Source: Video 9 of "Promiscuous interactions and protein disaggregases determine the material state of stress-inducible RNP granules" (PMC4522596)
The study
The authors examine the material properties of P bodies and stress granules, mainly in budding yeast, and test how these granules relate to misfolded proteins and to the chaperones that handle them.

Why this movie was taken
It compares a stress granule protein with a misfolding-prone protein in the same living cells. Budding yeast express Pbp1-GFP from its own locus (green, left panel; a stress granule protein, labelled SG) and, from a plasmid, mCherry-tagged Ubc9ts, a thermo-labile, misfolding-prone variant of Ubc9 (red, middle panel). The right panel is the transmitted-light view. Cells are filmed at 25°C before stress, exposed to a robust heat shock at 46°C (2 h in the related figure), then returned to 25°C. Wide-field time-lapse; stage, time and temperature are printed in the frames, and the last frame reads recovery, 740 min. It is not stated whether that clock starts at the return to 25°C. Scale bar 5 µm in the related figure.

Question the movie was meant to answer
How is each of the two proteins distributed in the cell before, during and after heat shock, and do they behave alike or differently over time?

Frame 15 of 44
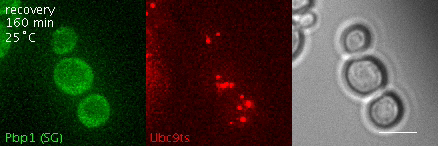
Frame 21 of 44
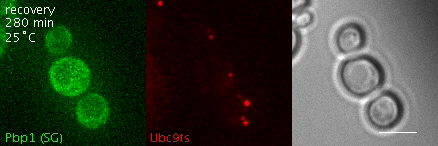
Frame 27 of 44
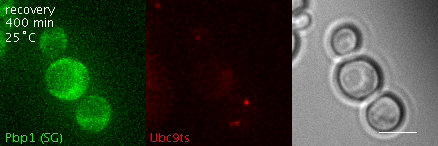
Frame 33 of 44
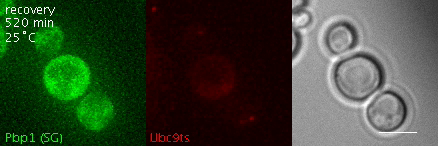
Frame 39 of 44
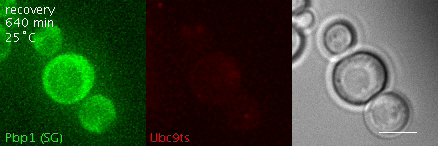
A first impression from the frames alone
The middle cell enlarges isotropically for hours without budding. Seen: the middle cell widens by roughly 40% in diameter from 160 to 740 min, implying well over a doubling of volume if it is near spherical. It stays round and unbudded while its Pbp1 signal remains bright; its neighbours enlarge much less. Established: yeast normally polarise growth into a bud after Start, and cells growing in prolonged G1 become oversized. Inference: growth has restarted without Start or without polarity, perhaps through a lasting checkpoint, wall-stress signalling or damage to polarity proteins. Loss of SUMO function is a less likely cause, because the chromosomal UBC9 is presumably intact.

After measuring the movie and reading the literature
Heat-shocked yeast cell swells threefold without budding
After a severe heat shock one yeast cell resumed growing and became about three times its volume over ten hours as an ever rounder ball with no bud seen, although the paper cites this same movie as showing return to the cell cycle.

The observation is real, but it is one cell of three. What cannot be tested comes first: there is no marker for cell-cycle stage or polarity, no unheated control and no later viability, so the cause is inference.

Between 160 and 740 min of recovery the middle cell's diameter rises 42% by its transmitted-light edge and 53% by its GFP outline, roughly a three- to four-fold volume gain for a sphere. Growth is slow at first and reaches a doubling time of about 3 h, while the cell becomes rounder. I viewed all 30 frames from 15 to 44: no bud. An outline test that registers a synthetic bud of 0.4 µm radius finds no protrusion in the half of the outline free of neighbours. Fluorescence frames are maximum projections, so a bud could hide only directly above, below or in a contact zone. A thick GFP-rich cytoplasm surrounds the vacuole, and Pbp1 is not diluted relative to the lower neighbour, which suggests biosynthesis.

Repetition is weak. Over a shared 480-min window the middle cell gains ×2.27. Of eight usable cells in Videos 7 and 8 none is a clear match: the nearest gain ×1.47 and ×1.72, one small cell gains ×3.59 but may be an existing bud, and five gain ×1.00-1.38. The upper neighbour gains ×2.12 by a GFP fit spoiled by printed text, and about ×1.4 by transmitted light. The Video 7 large cell carries luciferase, so loss of SUMO function is not shown to be needed.

I tested whether clearing aggregates sets which cells grow. In the middle cell foci fall below 2% of signal from about 320 min and faster growth follows, but across 11 cells there is no correlation (rho 0.10, p = 0.77).

The best reading is growth resumed before bud emergence, most simply a long pre-Start delay. A polarity defect, a later block with the touching cells as undivided daughters, or imaging damage are live rivals.

The paper says that cells which dissolved their granules re-entered the cell cycle, citing Videos 7-9; its related figure stops at 2 h and no size is plotted. In this cell, growth is demonstrated and division is not. Continued growth during a G1 block is well established (PMC6386581), and heat shock is known to inhibit Start (PMC3079750). What remains new is one example of it after severe heat shock.

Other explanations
1. Post-Start or mitotic block, or failed separation, with the touching cells as undivided daughters: contact persists throughout and neighbours also enlarge; no nuclear marker. About 18%.
2. Passed Start but cannot polarise (wall stress, actin or Cdc42 damage): isotropic growth fits equally well; inseparable here from a G1 delay. About 17%.
3. Imaging or chamber damage (44 time points of two-colour stacks, 8-14 planes): no unheated imaged control. About 10% as sole cause, more as contributor.
4. Passive or vacuolar swelling of a dying cell: disfavoured by acceleration, thick cytoplasmic rim and Pbp1 not diluted relative to the lower neighbour. About 3%.
5. Hidden bud: fluorescence is a maximum projection, and the outline test detects a 3-px synthetic bud but finds none in free directions. A bud exactly above or below, or inside a neighbour contact, is not excluded. About 2%.
6. Focus or display artefact: rejected for this cell, since GFP and transmitted-light edges agree.

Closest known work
Nearest: PMC6386581 (opened), Neurohr 2019: cdc28-arrested G1 yeast grow almost 10-fold, 65 to 600 fL, in 6 h. Same: growth continues while the cycle is blocked. Differs: genetic block. Left as new here: only that such growth is seen in a cell recovering from 46°C heat shock, arrest stage unproven.
PMC6744273 (opened), Moreno 2019: aggregation limits chaperones and Cln3, arrests aged cells in G1 and raises budding volume in young cells with aggregates. Differs: no acute heat shock; here the fastest growth comes after most visible foci have gone.
PMC3079750 (opened): states that heat shock transiently inhibits Start; G1 delay of cdc48-3 at 38.5°C. No size track in the passages read.
PMC8403982 (opened): continuous 38°C enlarges cell area 19%, vacuoles more; during heat, far smaller.
PMC4546815 (opened): budding suppressed at 46°C in bulk culture; no recovery tracking.
Abstracts only: PMC5496861, stress-induced Cip1 inhibiting G1 Cdk; PMC2699537, Rho1/Mpk1 feedback and actin depolarisation under wall stress, relevant to rival 2.

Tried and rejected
Aggregate clearance predicts growth: no correlation (n = 11; rho 0.10 with clearance frame, 0.09 with mean foci fraction; still none without the Video 8 left cell). Video 8 top and bottom cells clear by frames 17-19 and grow ×1.00 and ×1.03; Video 7 cells that keep foci grow ×1.17 and ×1.38.
Focus/edge artefact: rejected for the middle cell, accepted for the lower cell late in the movie and for the Video 7 'right' cell (its ×3.6; excluded from the counts).
First-pass ratios in a check for Videos 7 and 8 used badly fitted early frames (and the upper-cell ring in the main movie was wrong); replaced by the shared-window values of a check.
Upper-cell GFP fit (×2.12) not trusted because of printed text over the cell, but reported. Absolute Pbp1 rise not used because background drifts.
SUMO-loss cause: not required, not tested.

